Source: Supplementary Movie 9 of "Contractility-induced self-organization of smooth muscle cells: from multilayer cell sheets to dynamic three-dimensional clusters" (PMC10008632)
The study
The authors culture bovine aortic smooth muscle cells (passages 3-10) on flat surfaces, where the cells can form three-dimensional clusters. They film the cultures and compare cluster behaviour with physical models that treat clusters like liquid drops.

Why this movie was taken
Two clusters that touch sometimes fuse into one. This movie follows a cluster already made by such a fusion, sitting on the surrounding smooth muscle cell layer, and was added during peer review when the authors were asked what happens after fusion. It is a single panel of transmitted-light images (the paper calls them both bright-field and phase contrast; 10X objective), with no fluorescent marker. No drug treatment is stated for this movie; the seeding density and whether the surface is plastic or fibronectin-coated glass are not given. The printed clock runs from 00:00 to 24:00 (hours:minutes); 73 frames fit the usual interval of 20 min. Scale bar 100 µm.

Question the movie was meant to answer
What happens, if anything, to the shape, size and position of a fused cluster over the following day?

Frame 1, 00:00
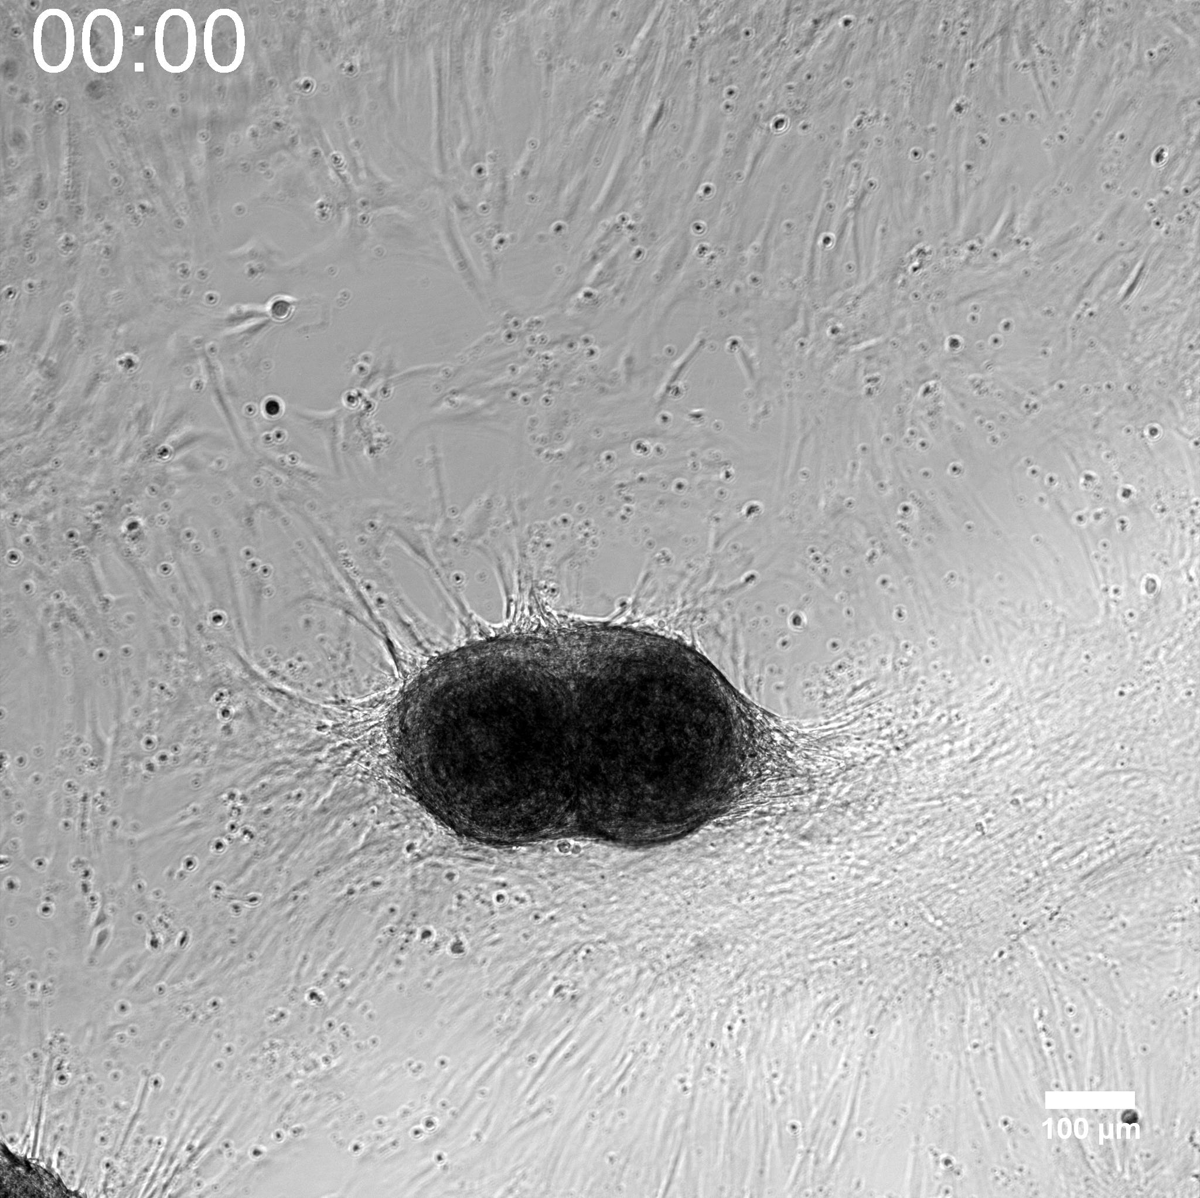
Aortic smooth muscle cells are contractile: actomyosin inside each cell pulls on cadherin junctions with its neighbours and on integrin adhesions to matrix and substrate. In culture, when cell-cell pull outweighs adhesion to the surface, a layer can retract and round up into a multilayered cluster, which stays tethered to the spread cells around it. Here two such clusters have already merged into one body about 405 µm long and 250 µm wide, too thick for much light to pass.

Fusion is incomplete in shape. Two lobes remain, with a faint seam between them and a notch on one flank, while the opposite flank is already nearly smooth, probably because cells have bridged the neck there. Elongated cells wrap along the margin like a rind. At both ends, cells fan from the cluster into the layer, and thinner strands anchor the smooth flank across a sparsely covered area; their straightness suggests they carry tension. The layer is denser and aligned beside the notched flank and one end, so the pull on the cluster may be uneven.

The movie tests whether cortical tension and cohesion round this body like a merging drop, whether contraction compacts it, or whether its tethers hold it elongated or drag it. A still frame cannot distinguish these.

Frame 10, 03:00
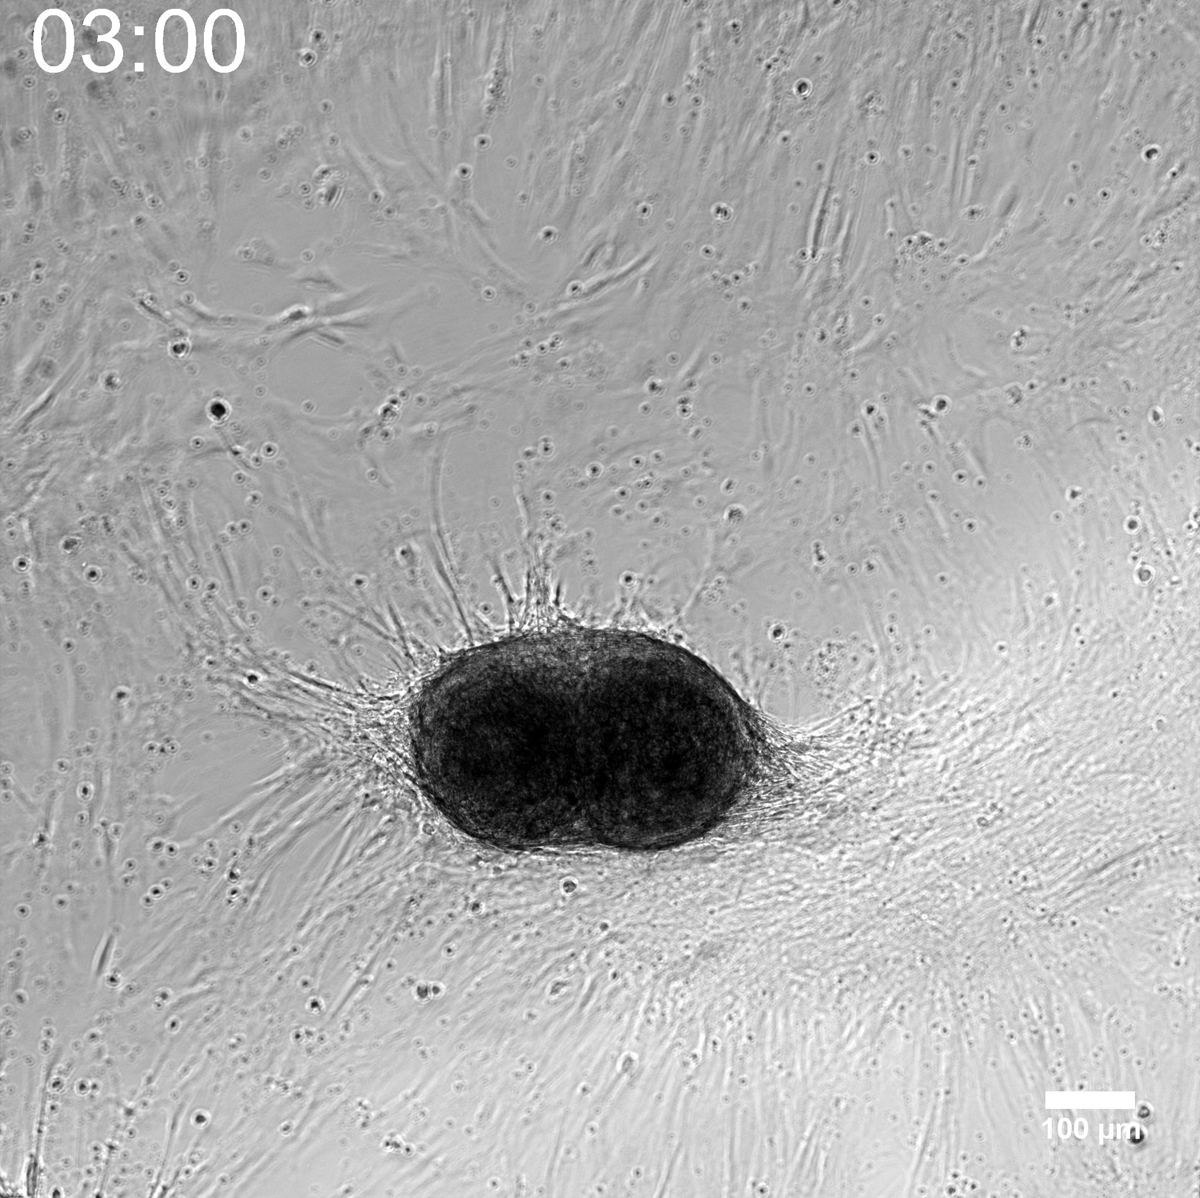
The fused cluster barely relaxes over these three hours. Its two lobes and the seam persist, its width stays near 250 µm, and the notch shallows from about 13 to 9 µm. Length falls by about 15 µm, to roughly 390 µm, too little to separate rounding from compaction. A free liquid-like drop would round up, but here the cells' slow rearrangement, the stiff wrapping rind or the tethers could be resisting surface tension.

The tethers are more active than the body. At the sparser end, the cluster margin retreats by roughly 15-20 µm, and the adjoining cells now form a longer, more distinct fan converging on it. The opposite end advances slightly into its own fan, so the whole cluster shifts a little toward the denser layer. Along the smooth flank, long oblique strands give way to shorter, steeper ones, so these anchors are being remodelled. Unequal actomyosin pull through the two fans probably causes the shift. A neighbouring cluster at the field's edge withdraws the opposite way, which argues against simple stage drift.

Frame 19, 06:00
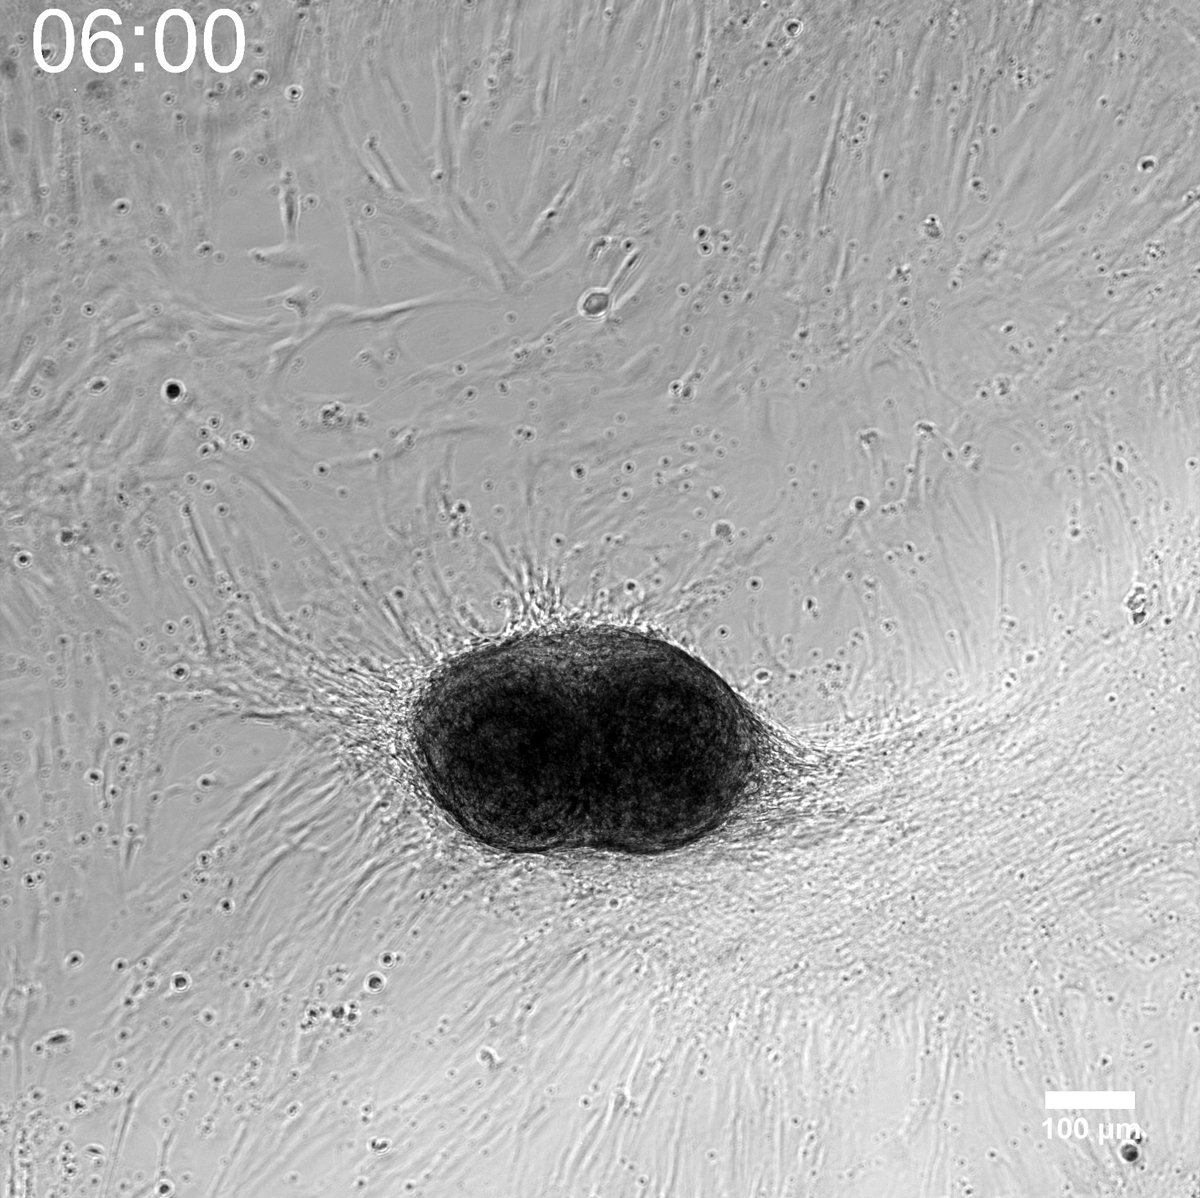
Between 03:00 and 06:00 the cluster rounds only very slowly and does not compact. Its length falls by just a few micrometres to about 390 µm while its width gains about as much, to about 255 µm, so the outline's area holds steady; that trade favours slow rounding over shrinkage, though it is close to the measurement limit. Both lobes and the seam persist. The notch stays about 10 µm deep, although the dark rind runs more continuously across it. Surface cells are probably bridging the neck while the interior hardly rearranges.

The shift toward the denser layer has also nearly stopped, suggesting that pull through the two fans is now closer to balance. Both fans remain attached, and the one toward the dense layer draws that end into a short taper, as expected of a tether under tension. Along the smooth flank, the few distinct strands become a denser fringe of short, radiating processes. Cells there are probably spreading from the cluster or re-anchoring it, which would resist rounding, though forces are not measured here.

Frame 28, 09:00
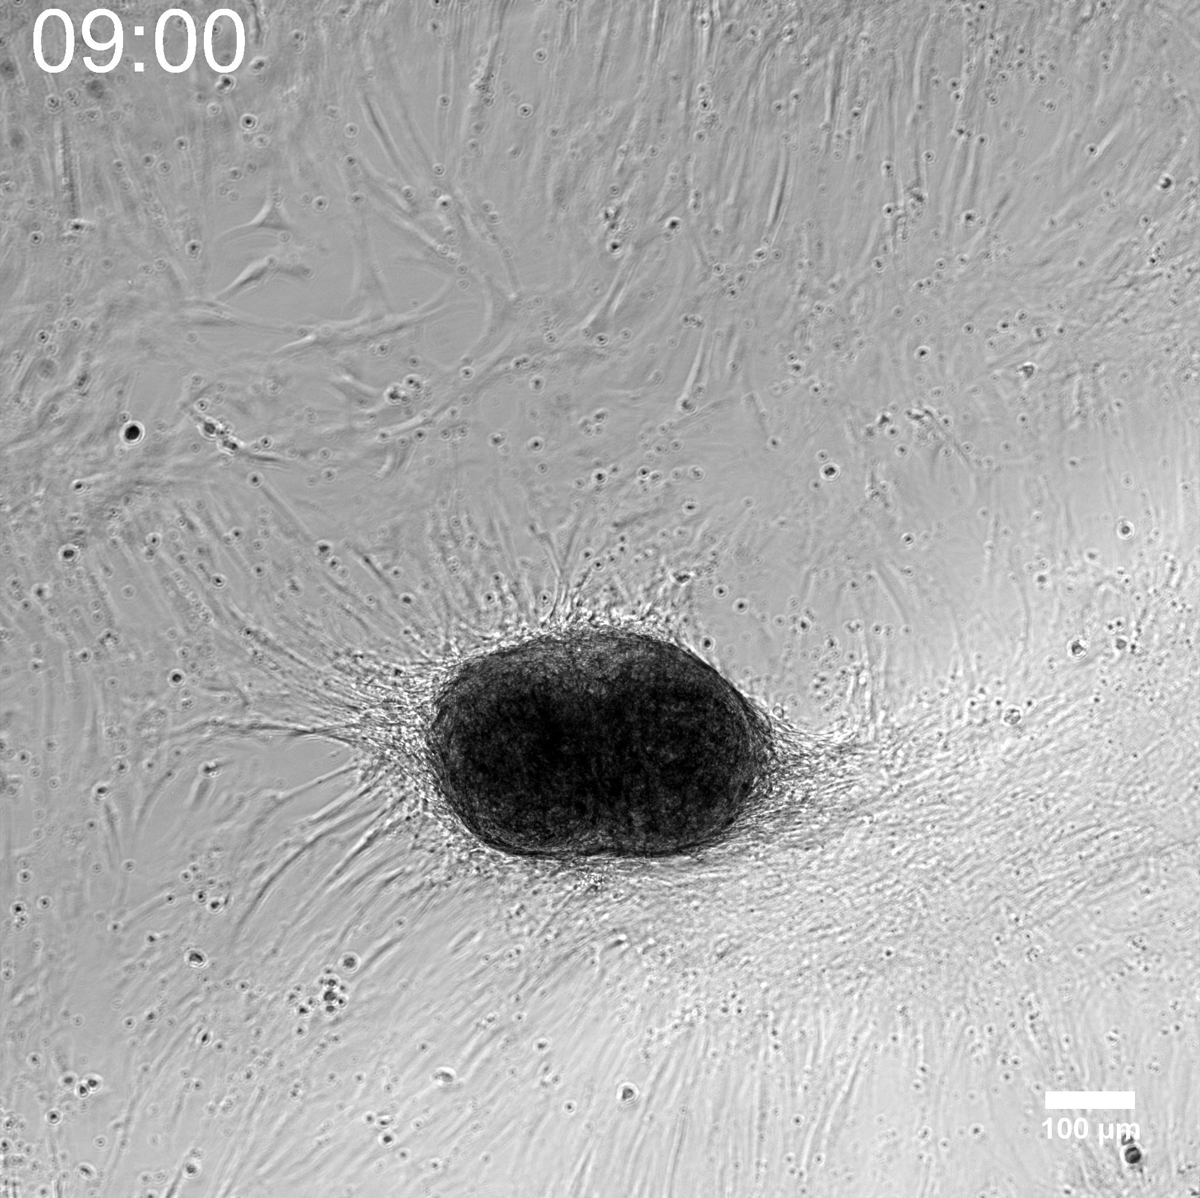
The fused cluster creeps toward the denser layer again while its surface slowly smooths. Its sparse-side end retreats by nearly 20 µm and the opposite end advances by less than 10 µm, so the near-stop at 06:00 was a pause rather than a lasting force balance. Trailing cells now draw out into longer, more discrete strands. Unequal actomyosin pull through the two fans remains the likeliest cause, although active crawling by cells at the leading end could contribute.

Surface cells continue to fill the neck: the notch becomes a shallow dip and the rind there flattens, while the seam fades. Yet both lobes remain visible, with the cluster roughly 385 µm long and 260 µm wide. The unequal movement of the ends shortens it by about 10 µm with at most a few micrometres of widening. Over the nine hours its length-to-width ratio has drifted from about 1.6 to 1.5, so rounding is under way but very slow, and slight compaction may contribute.

At the leading end, the taper broadens and becomes blunter, probably because cells there are rearranging or tension through that tether has eased. The smooth flank keeps its radiating fringe.

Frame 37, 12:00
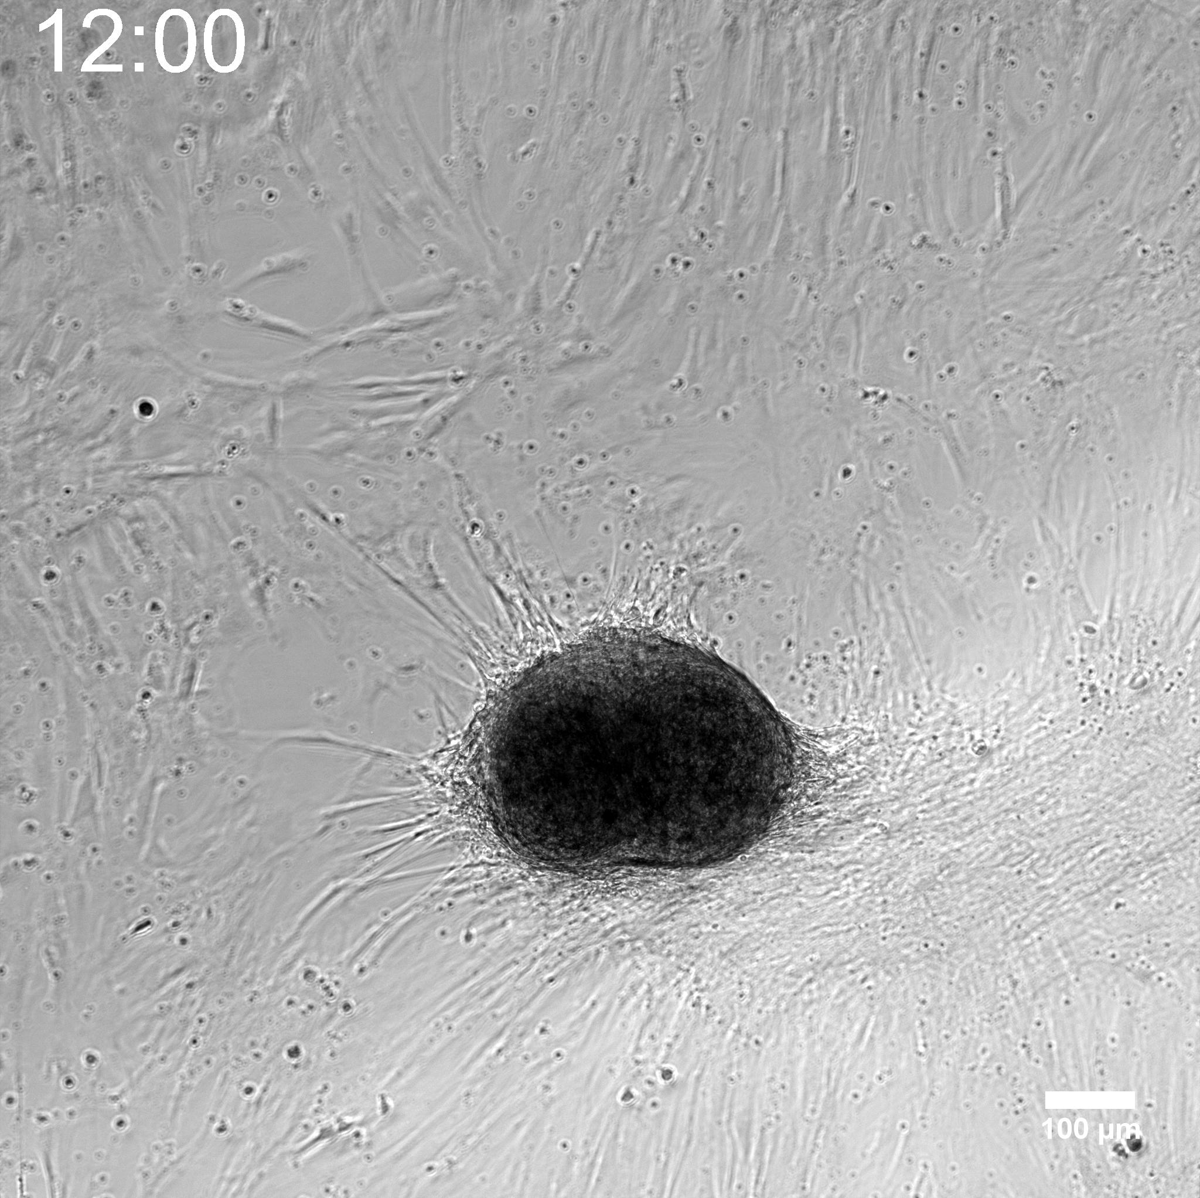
The fused cluster now rounds up and moves faster as its sparse-side anchorage gives way. Until about 11:00 the trailing end only creeps. The fan there then opens into bare gaps, leaving a few taut strands with concave cluster edge between them, and the end retreats quickly. Over three hours it retreats about 60 µm while the leading end advances about 25 µm, so the body shortens to roughly 350 µm and widens slightly to about 265 µm.

This sequence supports tethers having helped hold the cluster elongated: as adhesions there probably detached, cortical tension and cohesion could pull the lobes together, while the fan at the dense end went on pulling. The reverse is also possible, with contraction of the cluster tearing the fan. Shortening with widening favours rounding, though the outline's area falls slightly, so some compaction or thickening may contribute. A shallow notch remains and the seam is hard to trace, so relaxation is still incomplete.

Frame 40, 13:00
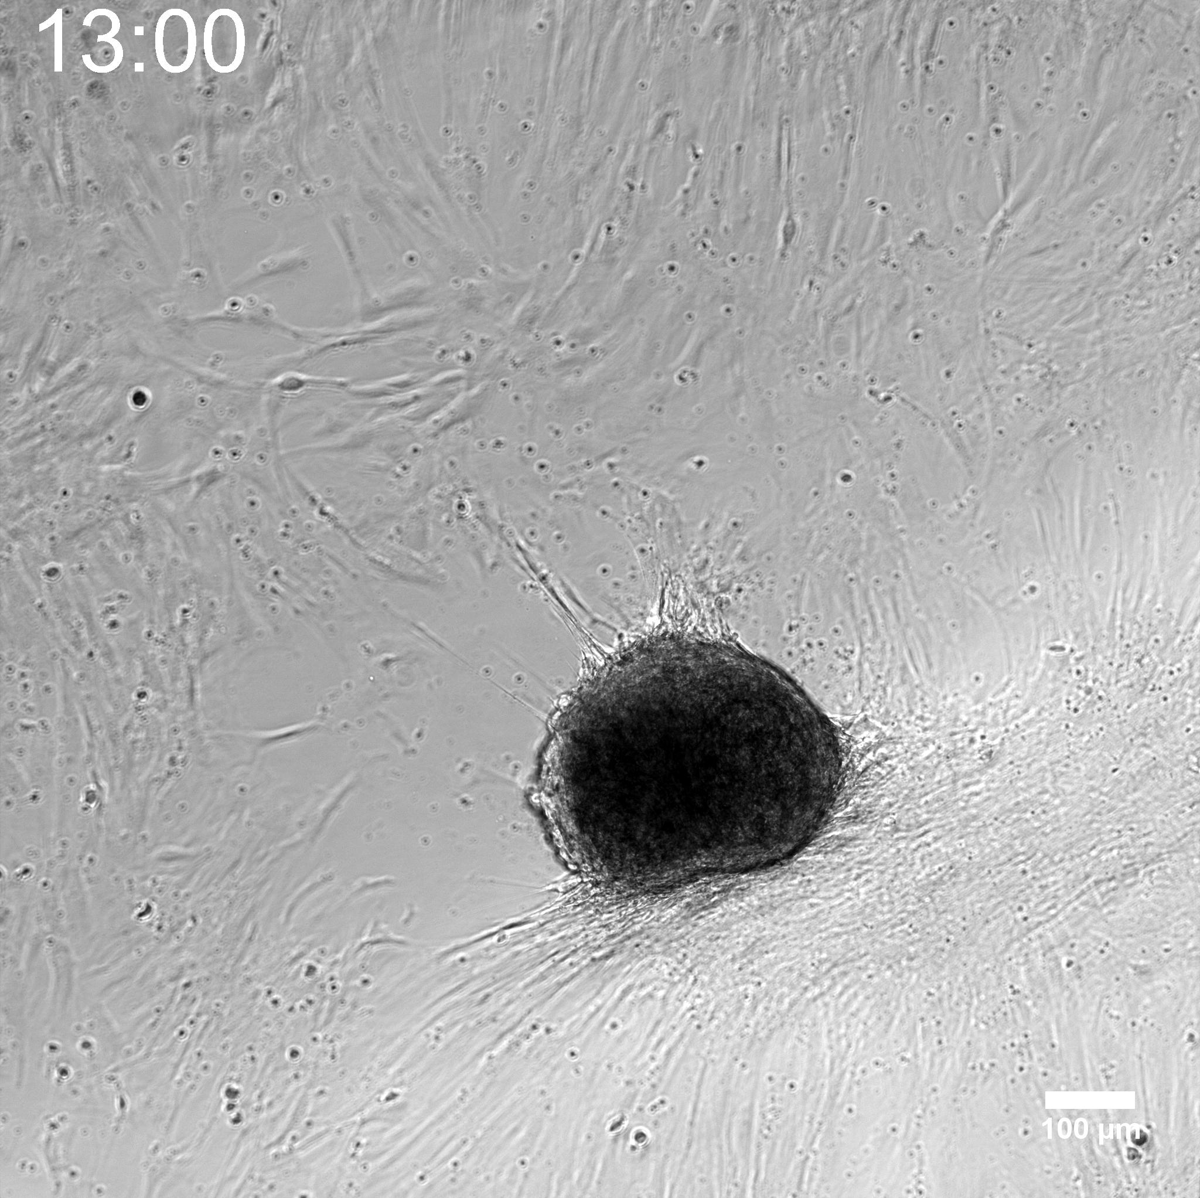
The cluster breaks free at its sparse-side end and is pulled toward the dense layer. The thinning fan first gathers into a point. Between 12:20 and 12:40 most of it lets go and collapses onto the trailing surface as a rough rim of rounded cells, leaving bare substrate and a few thin straight threads, probably retraction fibres.

The leading end, which had crept about 25-30 µm over the previous three hours, then advances about 55 µm in this hour, mostly after that release. This supports the fan as a load-bearing restraint and the dense-side cells as a sustained pull, although active crawling could add to it. Nearby strands that ran straight to the cluster are now curved and detached, probably slack.

The trailing lobe also swings toward the aligned layer, where a strand bundle still holds it, while a cord and fringe anchor the smooth flank. The trailing end gains on the leading one, so the opaque body shortens to about 320 µm and widens to about 285 µm, faster rounding than in any earlier hour. Part of it precedes the release, as the fan is still thinning, so loss of restraint probably helps rounding but need not be its trigger. The notch persists.

